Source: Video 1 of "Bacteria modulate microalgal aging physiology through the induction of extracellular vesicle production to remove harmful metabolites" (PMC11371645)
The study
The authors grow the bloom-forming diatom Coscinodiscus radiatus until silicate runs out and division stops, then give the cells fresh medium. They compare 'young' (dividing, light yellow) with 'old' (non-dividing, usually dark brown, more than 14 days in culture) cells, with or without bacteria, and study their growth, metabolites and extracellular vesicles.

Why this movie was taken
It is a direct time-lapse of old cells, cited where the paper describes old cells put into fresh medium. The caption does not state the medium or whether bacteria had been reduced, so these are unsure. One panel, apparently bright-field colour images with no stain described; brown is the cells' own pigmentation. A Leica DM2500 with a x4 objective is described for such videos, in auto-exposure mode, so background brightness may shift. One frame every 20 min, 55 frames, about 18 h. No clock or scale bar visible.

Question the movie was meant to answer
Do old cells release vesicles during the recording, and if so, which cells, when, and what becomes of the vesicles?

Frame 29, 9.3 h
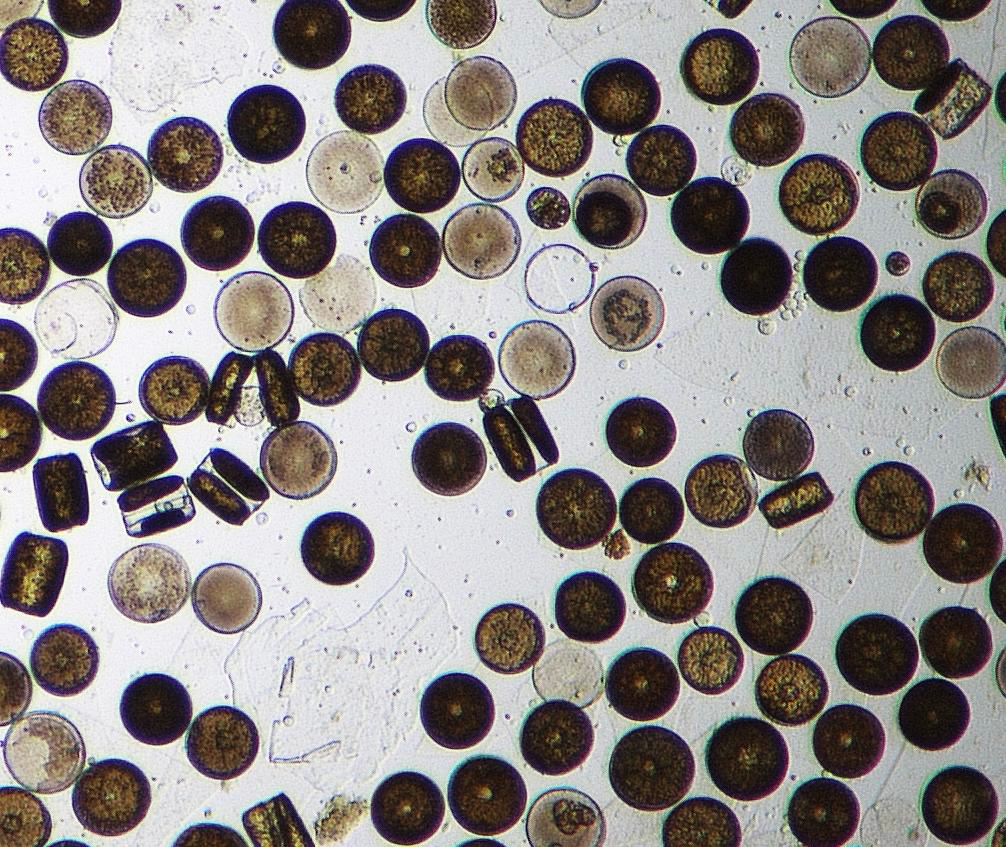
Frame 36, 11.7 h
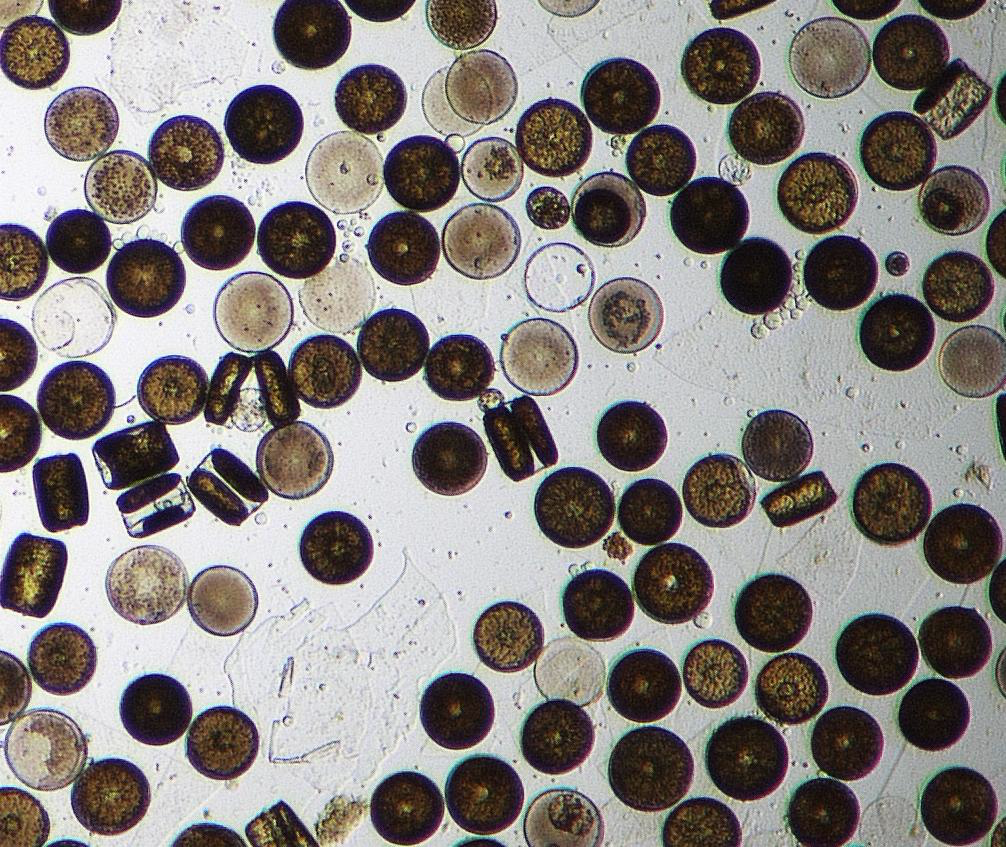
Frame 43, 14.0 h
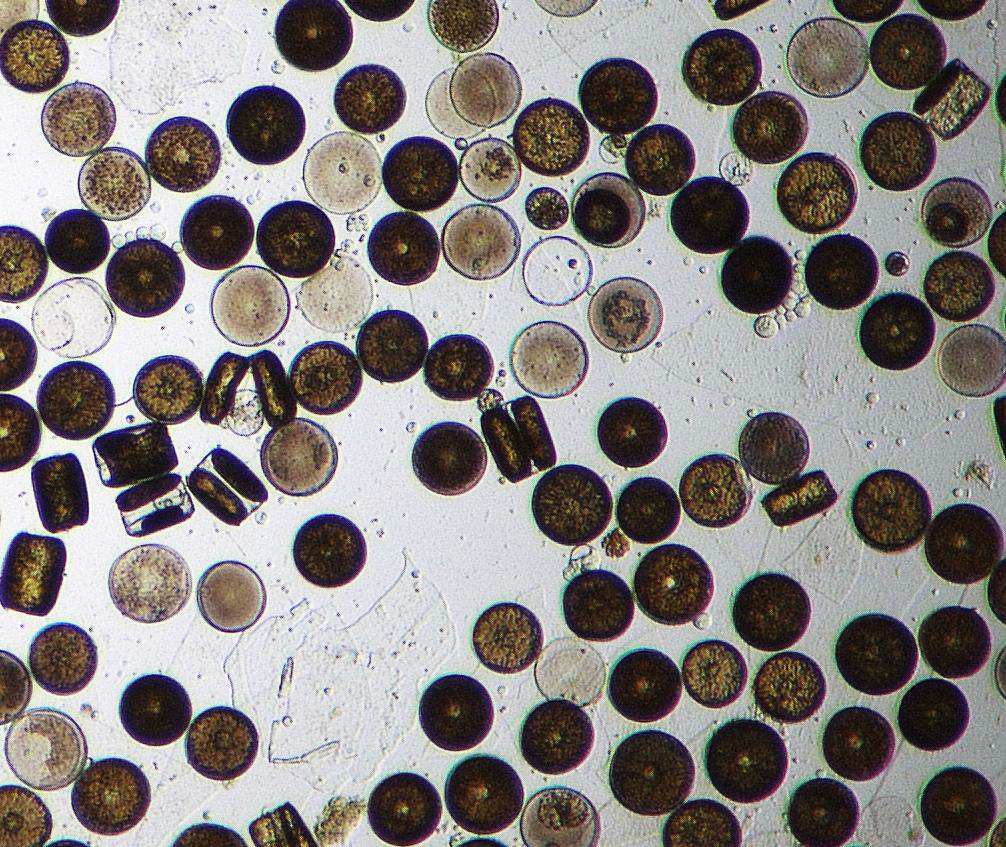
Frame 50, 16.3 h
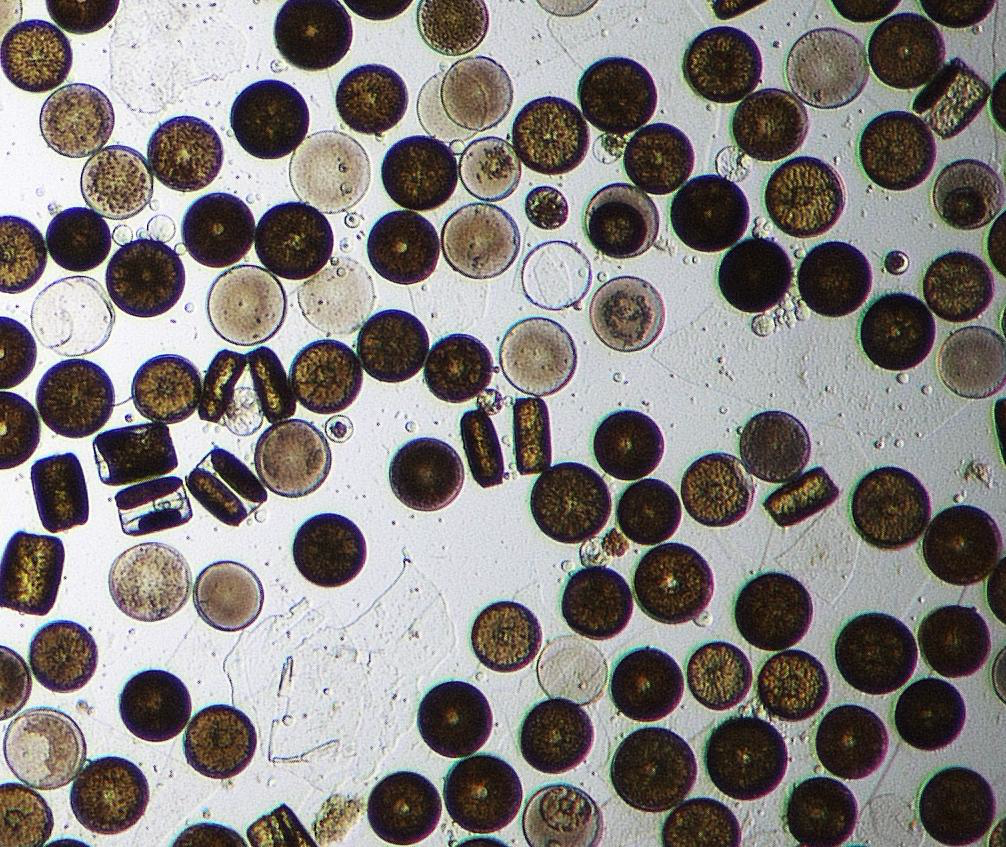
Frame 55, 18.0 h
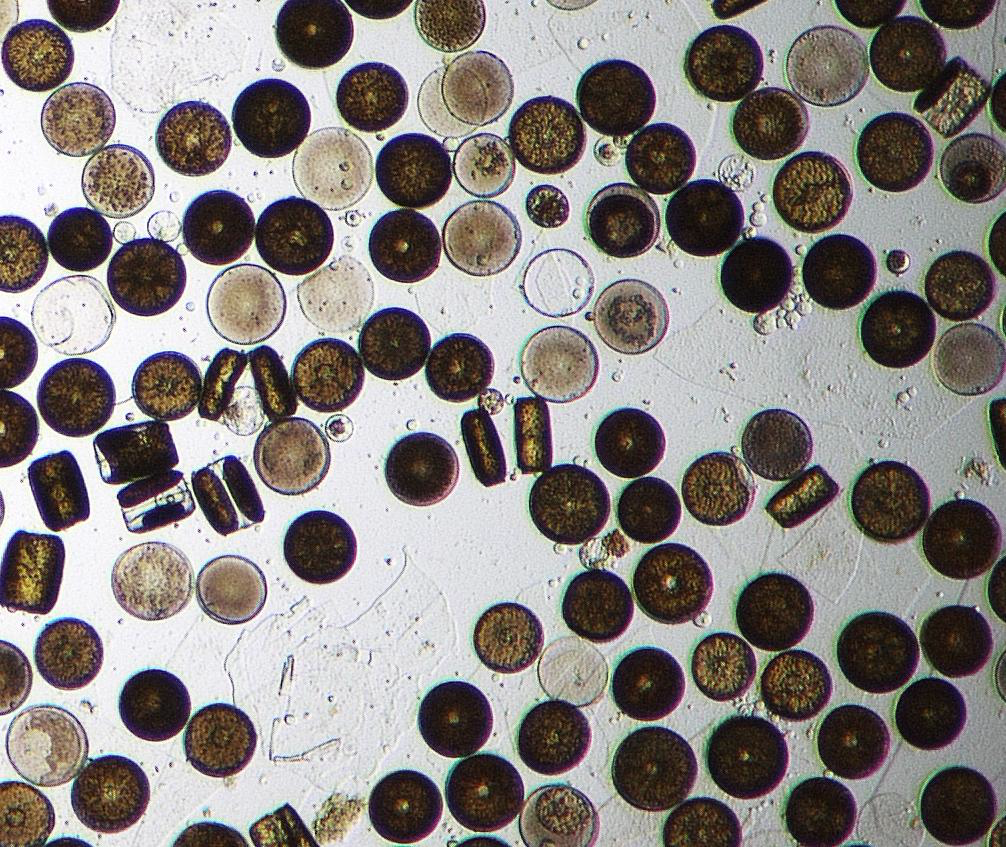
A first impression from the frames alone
An isolated vesicle stays small while touching vesicles from the same rim coarsen. Seen: at 11.0 h several small spheres and one separate shoulder sphere are on the same rim. The clustered ones become fewer and larger and are mainly two big clear bodies by 15.3 h, which then change little to 18.0 h. The lone sphere remains visible and small throughout. Inference: this is a built-in control. If swelling were only osmotic, the lone sphere in the same medium should also grow. Coarsening may therefore depend on contact and fusion, or on different contents or continued supply from the cell. The later plateau fits running out of partners or reaching osmotic balance. This refines the notes' proposal of fluid uptake.

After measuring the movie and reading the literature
Vesicles on one diatom grow very unequally
On one old diatom, one bubble stays small while others on the same rim swell greatly and partly merge, but bubbles elsewhere show that touching a neighbour does not decide which ones grow.

An old diatom near the upper left bears no visible vesicles until frame 33. At frame 34 (11.0 h) at least six clear spheres sit on its rim, one of them apart on the right shoulder. The first reader saw the outcome correctly: the row becomes two large bodies while the shoulder sphere persists and stays small. This is one cell.

Circle fits change the details. The shoulder sphere grows from 8.9 to 11.7 px in 40 minutes, then holds at 10.7-11.9 px. The left sphere waits near 12 px for two hours, then reaches 21.7 px. On the right, two small spheres give way to one of 16.4 px, which reaches 31.6 px. There is no late plateau: both large bodies gain a further 1.7- to 1.9-fold in volume in the last 2.7 h.

Two results go against the idea of a built-in control. The shoulder sphere lies against two cells throughout, and a sphere in the touching row also fails to grow. More tellingly, of five spheres I could follow while they touched no other vesicle, three grew, including one in open water between cells (10.3 to 14.1 px). Of three touching spheres, two grew without merging and one did not. These eight were chosen because they could be followed, so the counts show only that contact is neither necessary nor sufficient.

Mergers probably happen, on this cell and at least once elsewhere. But visible spheres cannot supply the final pair, which has about seven times their volume and nearly three times their membrane area. Spheres hidden by the cell could fill part of that gap, and this could not be tested.

What is shown is unequal growth in one medium. Identical swelling of all vesicles is therefore unlikely. The cause is inferred: differences in contents, permeability or membrane reserve fit best. Continued filling from the producer cell is possible for rim bodies, but the open-water sphere, which touches no cell in the image plane, argues against needing it. That two positions resumed growth in the same interval hints at a shared trigger, seen once.

The second movie, with methionine, shows unequal growth but not the contact rule. The source paper calls the vesicles stable and shows mixed sizes only as snapshots. In nystatin-treated mammalian cells, blebs are known to swell and merge with neighbours (PMC5082891). What remains is a new case of a known kind, of modest interest.

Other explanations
1. Contact and fusion decide growth (first reader): about 8% as the main cause. For: three probable mergers on this cell (R1+R2; L2 lost as L grows by about L2's volume; T lost as R jumps) and another pair becoming one sphere at f36-37 elsewhere. Against: 3 of 5 untouched spheres grow, T does not, and the movie 2 pair grows unfused.

2. Identical osmotic swelling of all vesicles: about 5%. Against: LONE and T stay constant while L and R grow in the same medium.

3. Continued supply through a link to the producer cell: about 20%. For: L, R and the movie 2 pair sit on the rim, the latter on pigmented stubs. Against: the open-water sphere grows about 2.6-fold in volume with no cell contact in the image plane. No neck is resolved.

4. LONE is held small by squeezing between two cells: about 10%. Against: the upper-right sphere also lies against two cells and doubles in volume.

5. Hidden vesicles supply L and R: about 15% as a substantial contributor. Faint out-of-focus spheres are seen at f34-36; L's gradual growth argues against.

6. Focus or exposure artefact: under 3% for the main contrast, because LONE is constant in the same frames.

Contributors overlap, so these do not sum to 100%.

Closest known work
PMC5082891 (opened): in nystatin-treated CHO cells, blebs grow (mean radius 0.8 to 2.2 µm in 10 min), neighbouring blebs often merge, and large spherical 'cell-vesicles' form, explained by osmotic inflow through pores. Same: growth plus merging of adjacent surface bodies. Different: drug-treated animal cells, minutes not hours; the passages read single out no static sibling. Left as new: only that diatom vesicles do this too, with growing and static ones side by side.

PMC11371645 (source, opened): same movie; calls EVs stable and does not describe this.

PMC6733836 (title and abstract only): silver-induced bleb growth with cation currents.

PMC10753850 (not opened): blebs as a source of extracellular vesicles.

PMC3038852 (abstract only): Bryopsis protoplasm aggregates in seawater, a loose algal parallel.

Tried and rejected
Contact as the rule: rejected by counts in both directions. Late plateau: rejected. LONE being replaced: no sign; found at its place in every frame f36-55. My own first preference, continued filling from the producer cell, was lowered after the open-water sphere was found to grow. Confinement of LONE was lowered by the upper-right sphere.

Failed or weak measurements: chained tracking of T at f45 and of L2 after f42 slipped; the smallest right-hand spheres fit poorly; T at f36 gave 15.9 or 12.7. Single movie 2 fits jumped (B1 46.0 at f60, then 41.4 at f70). Circles for the movie 2 free cluster and the right-hand pair of the main movie were visibly offset, so no budget is claimed; by eye the pair's two spheres of about 18 px became one of 23-24 px, near volume conservation. In the movie 2 cluster, large spheres look unchanged and small ones vanish at f92-95 with no visible gain by others, so a disappearance is not proof of fusion. Not possible here: hidden-vesicle check in depth, neck or dye imaging, osmotic shifts. No µm scale for the main movie.

